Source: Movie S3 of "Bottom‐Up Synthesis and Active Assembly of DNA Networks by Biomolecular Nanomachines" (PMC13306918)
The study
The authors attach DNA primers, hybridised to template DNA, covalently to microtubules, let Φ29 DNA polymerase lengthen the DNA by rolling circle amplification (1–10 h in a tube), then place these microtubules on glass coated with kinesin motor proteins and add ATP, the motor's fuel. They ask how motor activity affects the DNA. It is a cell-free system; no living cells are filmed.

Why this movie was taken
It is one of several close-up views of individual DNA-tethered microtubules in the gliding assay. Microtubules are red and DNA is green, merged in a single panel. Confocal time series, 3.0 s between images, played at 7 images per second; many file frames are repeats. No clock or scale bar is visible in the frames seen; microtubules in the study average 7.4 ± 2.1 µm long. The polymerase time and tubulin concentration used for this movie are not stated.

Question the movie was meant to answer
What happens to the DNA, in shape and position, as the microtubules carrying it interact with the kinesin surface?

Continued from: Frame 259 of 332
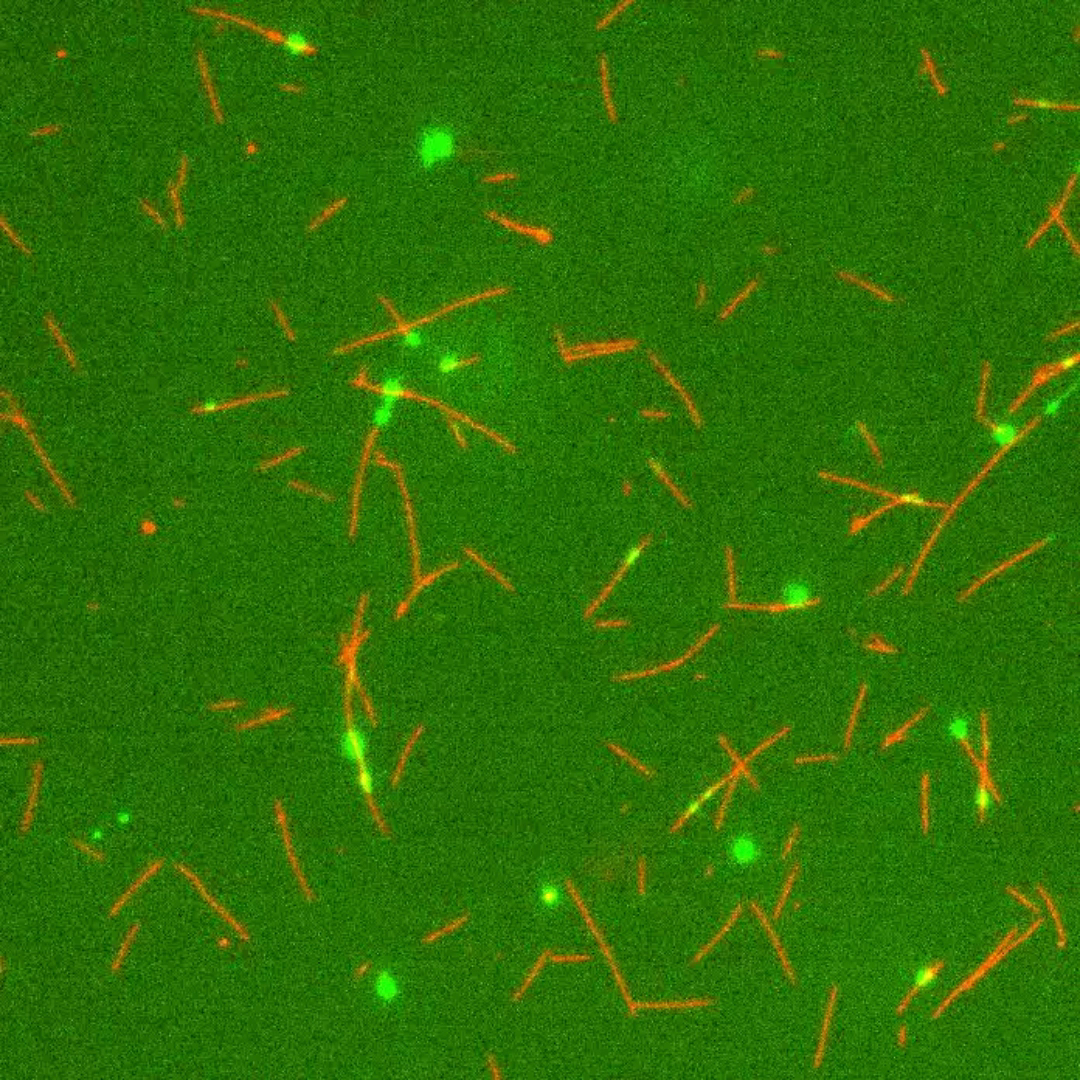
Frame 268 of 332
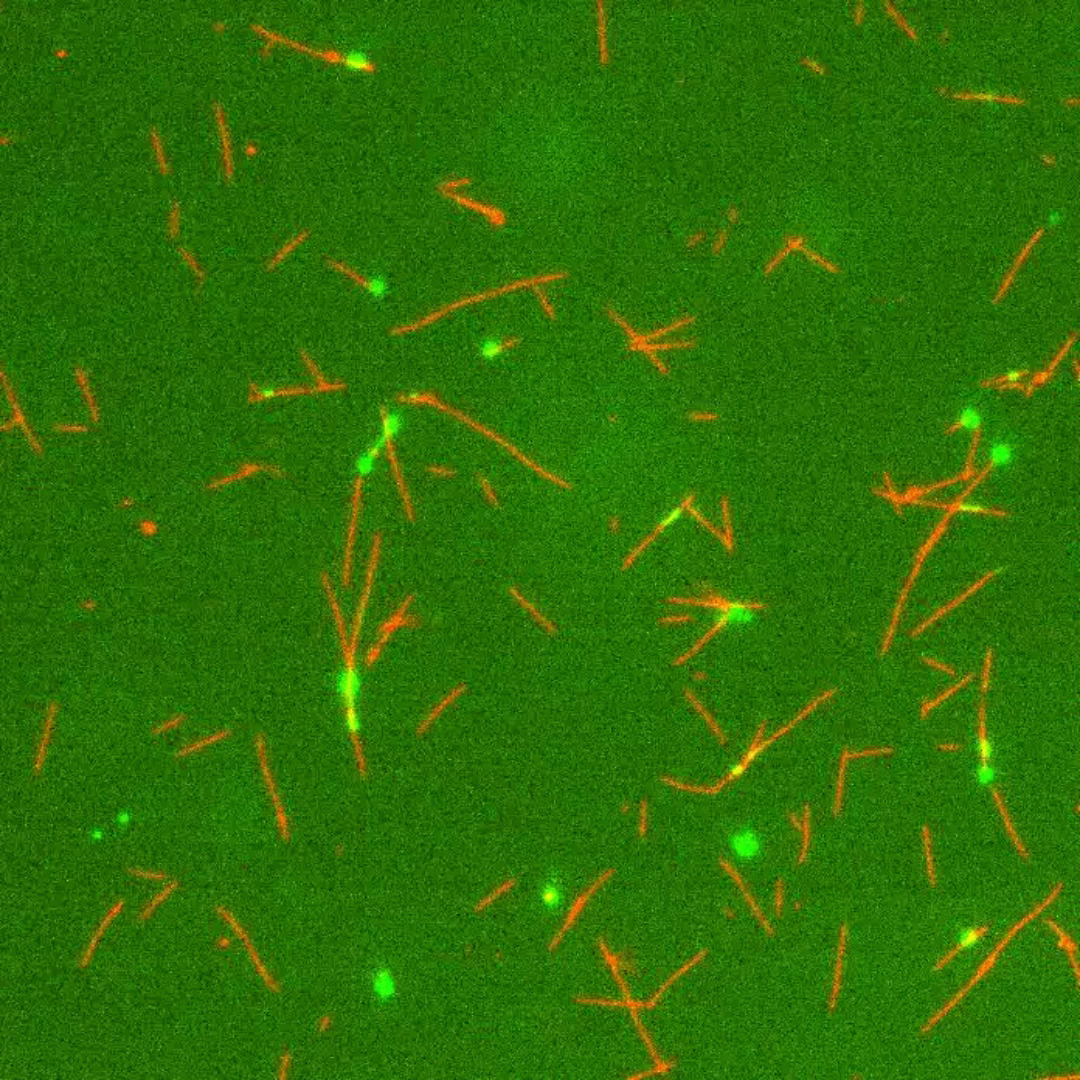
Kinesin now gives the clearest case of DNA stretched between two microtubules. In the first 3 s, the curved microtubule and the one gliding away beneath it pulled the two DNA lobes from about 2 to 3.5 µm apart, drawing a straight, thin thread between them. Tangled strands paying out under opposing pulls fit this better than two unconnected clumps.

In the next 3 s, the curved microtubule glided on with only a small DNA patch at its rear, while both lobes followed the lower microtubule by about 2 µm. The upper attachment probably slipped or broke. Yet the thread remains about 3.4 µm long, so an unseen strand, or a third microtubule now passing through the upper lobe, may still hold it taut.

At the right edge, the drawn-out DNA has become a compact clump following its microtubule, consistent with recoil after release. The newly arrived large clump drifted and blurred, as free DNA would. Two DNA-bearing microtubules at right have just slid past each other, another test of entanglement.

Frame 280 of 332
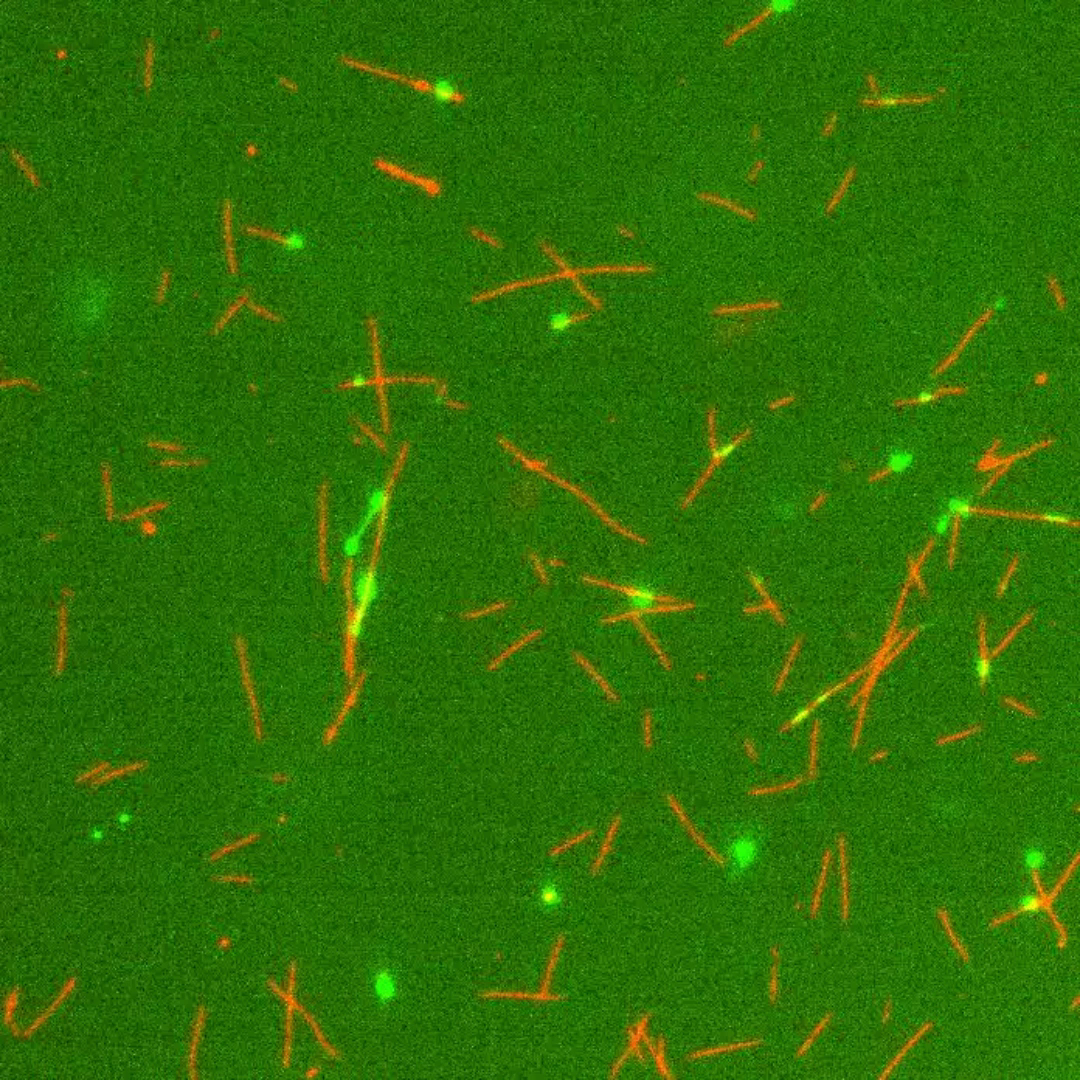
The drawn-out DNA has become cargo: kinesin pulls the lower microtubule about 6 µm in 9 s, and both lobes follow its rear, still joined by a straight thread. The thread stays about 3.4 µm long, although the curved microtubule is now far away and the third one glided off the other way without taking the upper lobe. My suggestion that the third microtubule held it taut was therefore probably wrong. A freely recoiling strand should have shortened, so the DNA may be tangled or bundled into its new shape, or extended by drag or brief sticking at the far lobe. A DNA-bearing microtubule now passes alongside in the opposite direction, overlapping the upper lobe, and could load it again.

A new candidate forms at right. The compact clump trailing the longest microtubule splits into two lobes about 1.7 µm apart: one keeps following it, while the other stays at the rear of a rightward-gliding microtubule. Shared DNA under opposing pulls, or two overlapping clumps separating, would look like this.

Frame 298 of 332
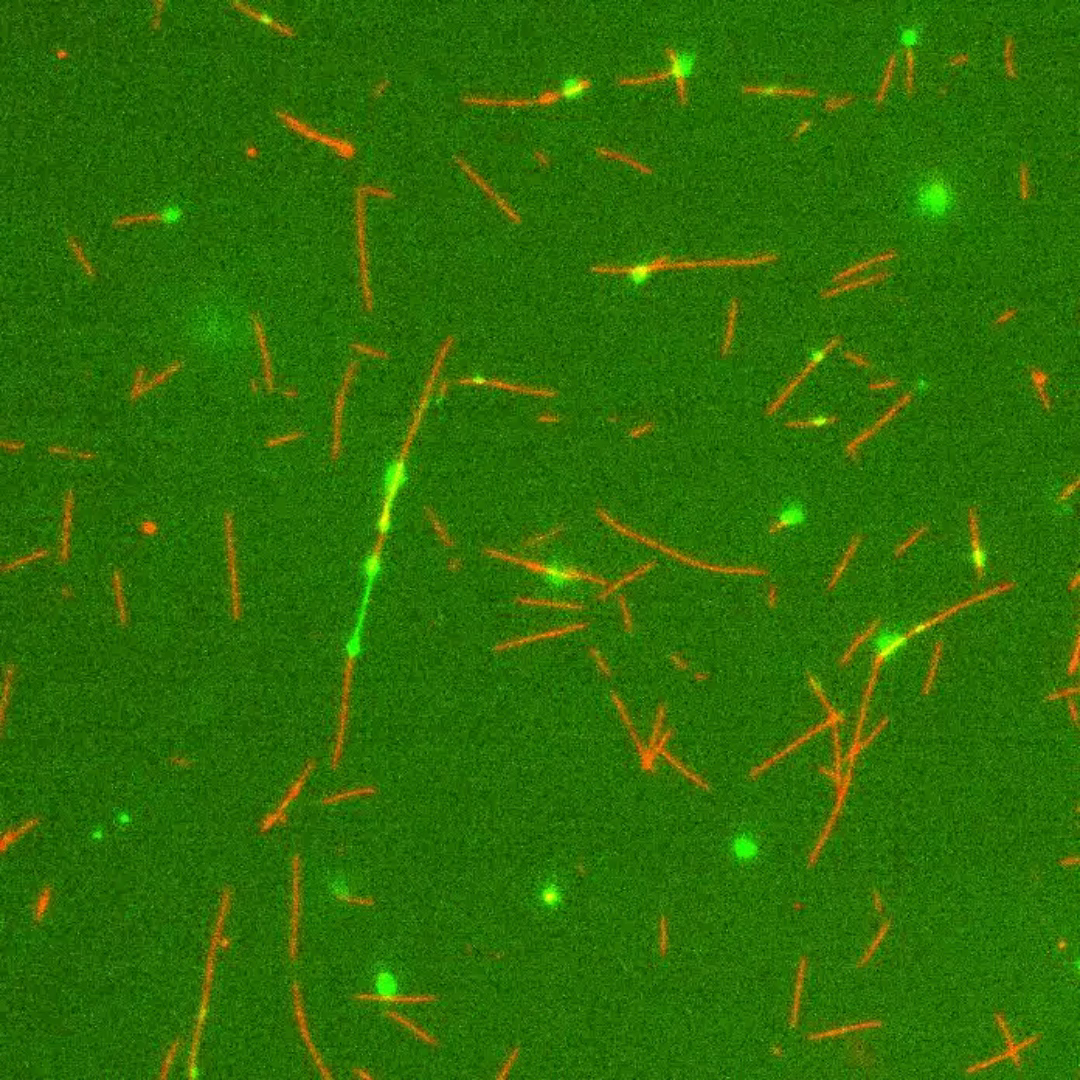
Kinesin has now clearly stretched DNA between two microtubules gliding in opposite directions. A DNA-bearing microtubule about 17 µm long, passing upward, caught the thread trailing the lower one. Over about 12 s the DNA became a straight, beaded line about 12 µm long: its upper half lies along the rear part of the long microtubule, and its lower half spans a bare gap of nearly 6 µm between the two rear ends. In the last 3 s the middle bead barely moved while the DNA-bearing ends went opposite ways, as expected when two tethers pull on one linked strand. The beads are probably coils not yet pulled out; lengthening by several micrometres this quickly is too much for Φ29 synthesis. Both microtubules keep gliding, but the lower one has just slowed from about 1.8 to 0.9 µm per 3 s, a first hint that the DNA loads its motors.

At right, the two lobes were drawn from about 2.6 to 4.2 µm apart, with a fainter strand beyond the upper lobe, which hardly moved. Within the next 3 s, one compact clump remained at the longest microtubule's rear, probably recoil after the far attachment released. That favours shared DNA over overlapping clumps, though its far anchor remains unidentified.

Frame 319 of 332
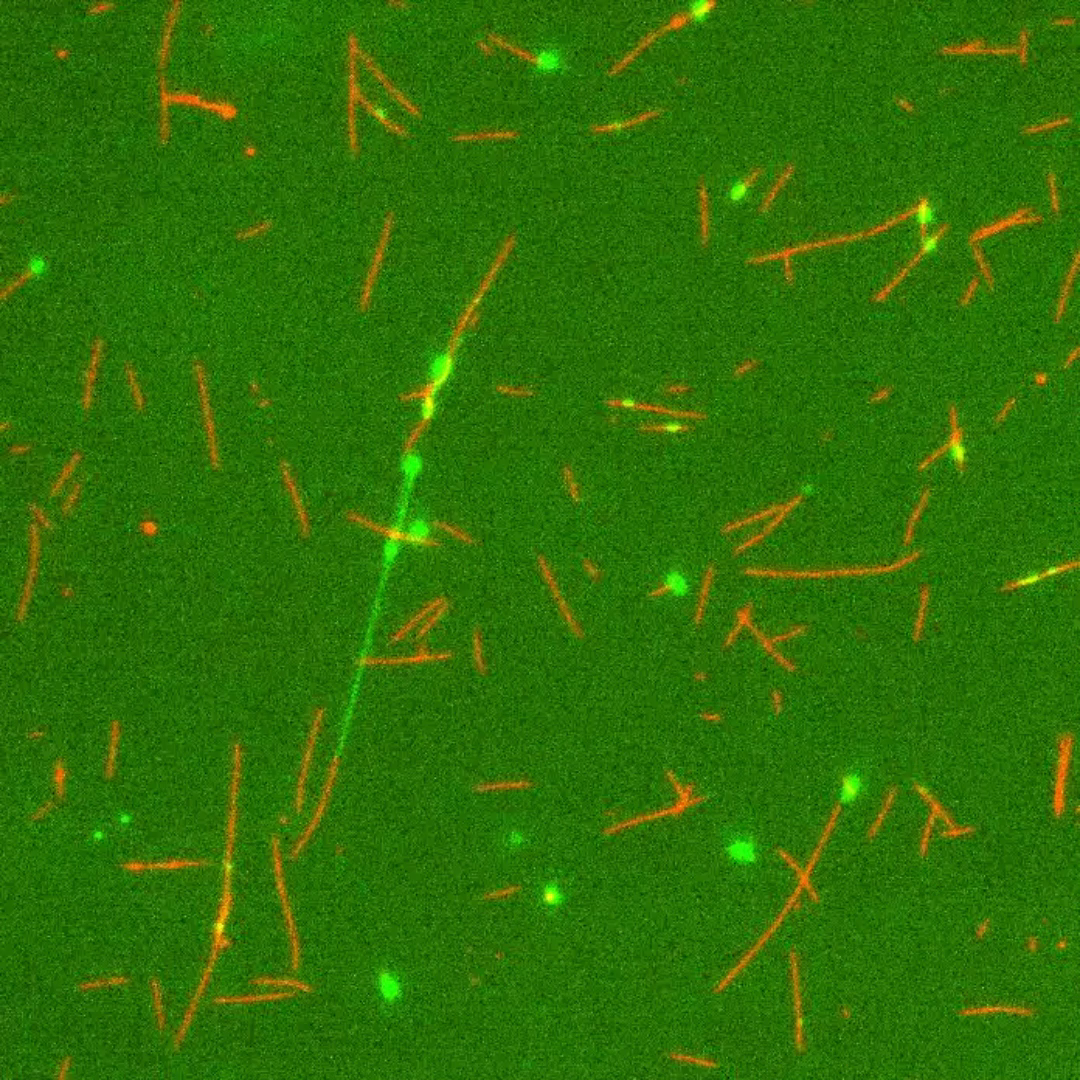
Two kinesin-driven microtubules gliding in opposite directions keep stretching the DNA they share: over about 15 s the gap between their rear ends widens from nearly 6 to about 22 µm, still spanned by one straight line.

The DNA behaves like a loaded elastic. The bead at the lower microtubule's rear came away and jumped about 3.7 µm toward the upper one within 3 s, faster than kinesin glides. The brighter stretch above it shortened from about 6.1 to 4.7 µm, then was drawn out to 6 µm again. Below it, about 15 µm of new, fainter thread has opened, probably coils paying out and leaving fewer strands per length.

Motor speed follows the load. The lower microtubule made only about 1 µm per 3 s as the line tightened, about 1.7 µm after the bead slipped, and 0.9 µm now, while unlinked microtubules keep to about 2 µm. DNA tension is therefore probably slowing the motors, though collisions could contribute. A microtubule carrying a clump now crosses the thread without bending it visibly.

At right, the longest microtubule and its clump part from the DNA-patched one without a visible thread.

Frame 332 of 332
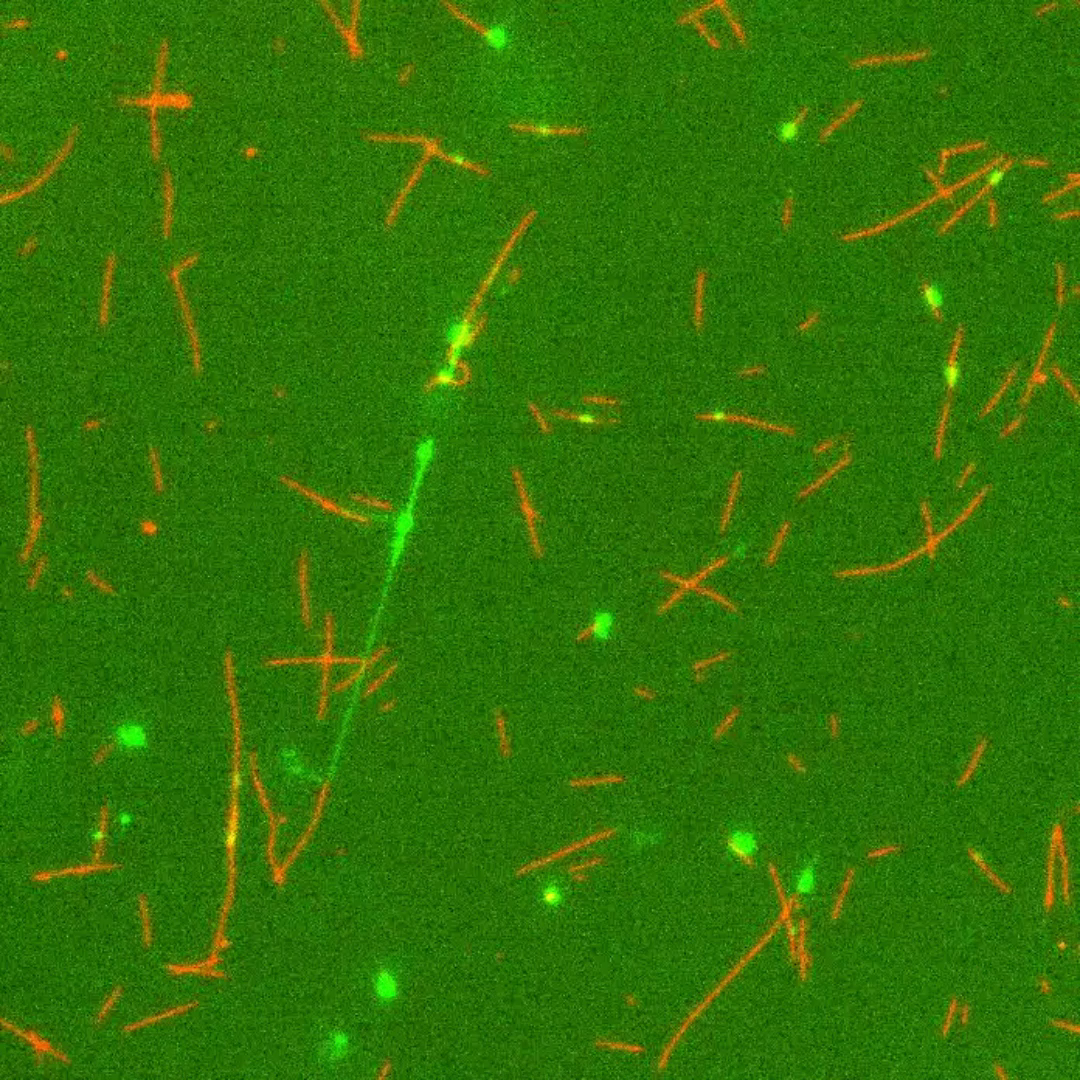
Kinesin is still stretching the shared DNA, but the linked microtubules are slowing. Over about 9 s each advances only about 2 µm, with steps falling from about 0.9 to 0.5–0.7 µm, while unlinked ones cover about 6 µm. The upper microtubule's rear end still comes up faster than its front, so the rear third of this 17 µm filament buckles and curls into a loop. Tension through DNA attached ahead of the tail, while motors under the tail keep pushing, would do this. A short microtubule that slid into the same place could also obstruct it, and the lower microtubule's tip has met a neighbour.

The crossing microtubule has become a third partner. Its clump caught on the thread and dragged the shared bead sideways by about 2 µm; the bead then sprang back about 2.5 µm, straightening the line, which is good evidence of tension. The clump stays on the thread, and a faint strand runs from it to the departing microtubule, so the line now branches.

The faint stretch grows from about 15 to 17 µm, the brighter one stays near 6 µm. Only haze joins the top bead to the upper microtubule, so that link is uncertain. At right, the longest microtubule's clump briefly stretched, then compacted, as released DNA would. The long thread has not visibly ruptured.

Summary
Surface-bound kinesins slide microtubules, while long amplified DNA rides on some of them as flexible, mostly coiled cargo. Taking frame 182 as about 0 s, DNA begins mainly in compact clumps. Gliding is evident by 6 s, at roughly 0.7 µm/s, and sorts the DNA into tethered clumps that trail microtubules, glass-bound clumps left behind and probably free clumps that drift away. Most meetings between microtubules end without a visible link. A possible DNA bridge opens and disappears at about 24–27 s. At about 57–60 s, diverging microtubules draw a short thread, which is then carried by one of them. A long microtubule passing the other way catches it, and by about 80 s the DNA is a straight, beaded line. The gap between the two rear ends grows from nearly 6 to about 22 µm by about 96 s, then further as both microtubules slow and the upper one's tail buckles into a loop. A third microtubule snags the thread and leaves its DNA clump on it. The thread is still unbroken along its visible length at the end, about 105 s.

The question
The movie answers it clearly for one long thread and partly in general. DNA normally stays coiled and moves with its microtubule. When DNA is shared by microtubules gliding apart, kinesin pulls it into a line about 24 µm long (frames 298–332). Its lengthening with microtubule separation, the recoil of a bead that slipped from one microtubule, and its springing straight after being dragged sideways support tension. Earlier bridges that vanished into compact clumps (216–220, and at right, 280–298) suggest release and recoil, but overlap is possible. The movie does not show how the DNA is linked, whether it is single-stranded, or its force. The upper attachment is only haze by frame 332.

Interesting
1. The lower linked microtubule slows to about 1 µm per 3 s as the line tightens, recovers to about 1.7 µm when a bead slips, then falls to 0.5 µm, while unlinked ones keep to about 2 µm. DNA tension may be loading the motors towards stall. Confidence is moderate, because late in the movie this microtubule also meets a neighbour and the upper one is joined by a short microtubule. Cutting the thread with a laser or nuclease should restore speed; varying kinesin density should shift the slowdown.

2. The thread extends unevenly: a bright stretch recoils from about 6 to 4.7 µm and is drawn back to about 6 µm, while a fainter one reaches about 17 µm. Coils may pay out where fewer strands share the load. The pattern is clear, its cause uncertain. Sparse labels along the DNA could separate uncoiling from strand sliding, and calibrated intensity could estimate strand number.

3. The earlier thread stayed about 3.4 µm long while trailing one microtubule for about 9 s, rather than recoiling. Entanglement or bundling may preserve the stretched shape, but drag or surface sticking could too; confidence is low. Stopping the motors, improving surface passivation and varying magnesium, which promotes strand association, would help distinguish these.

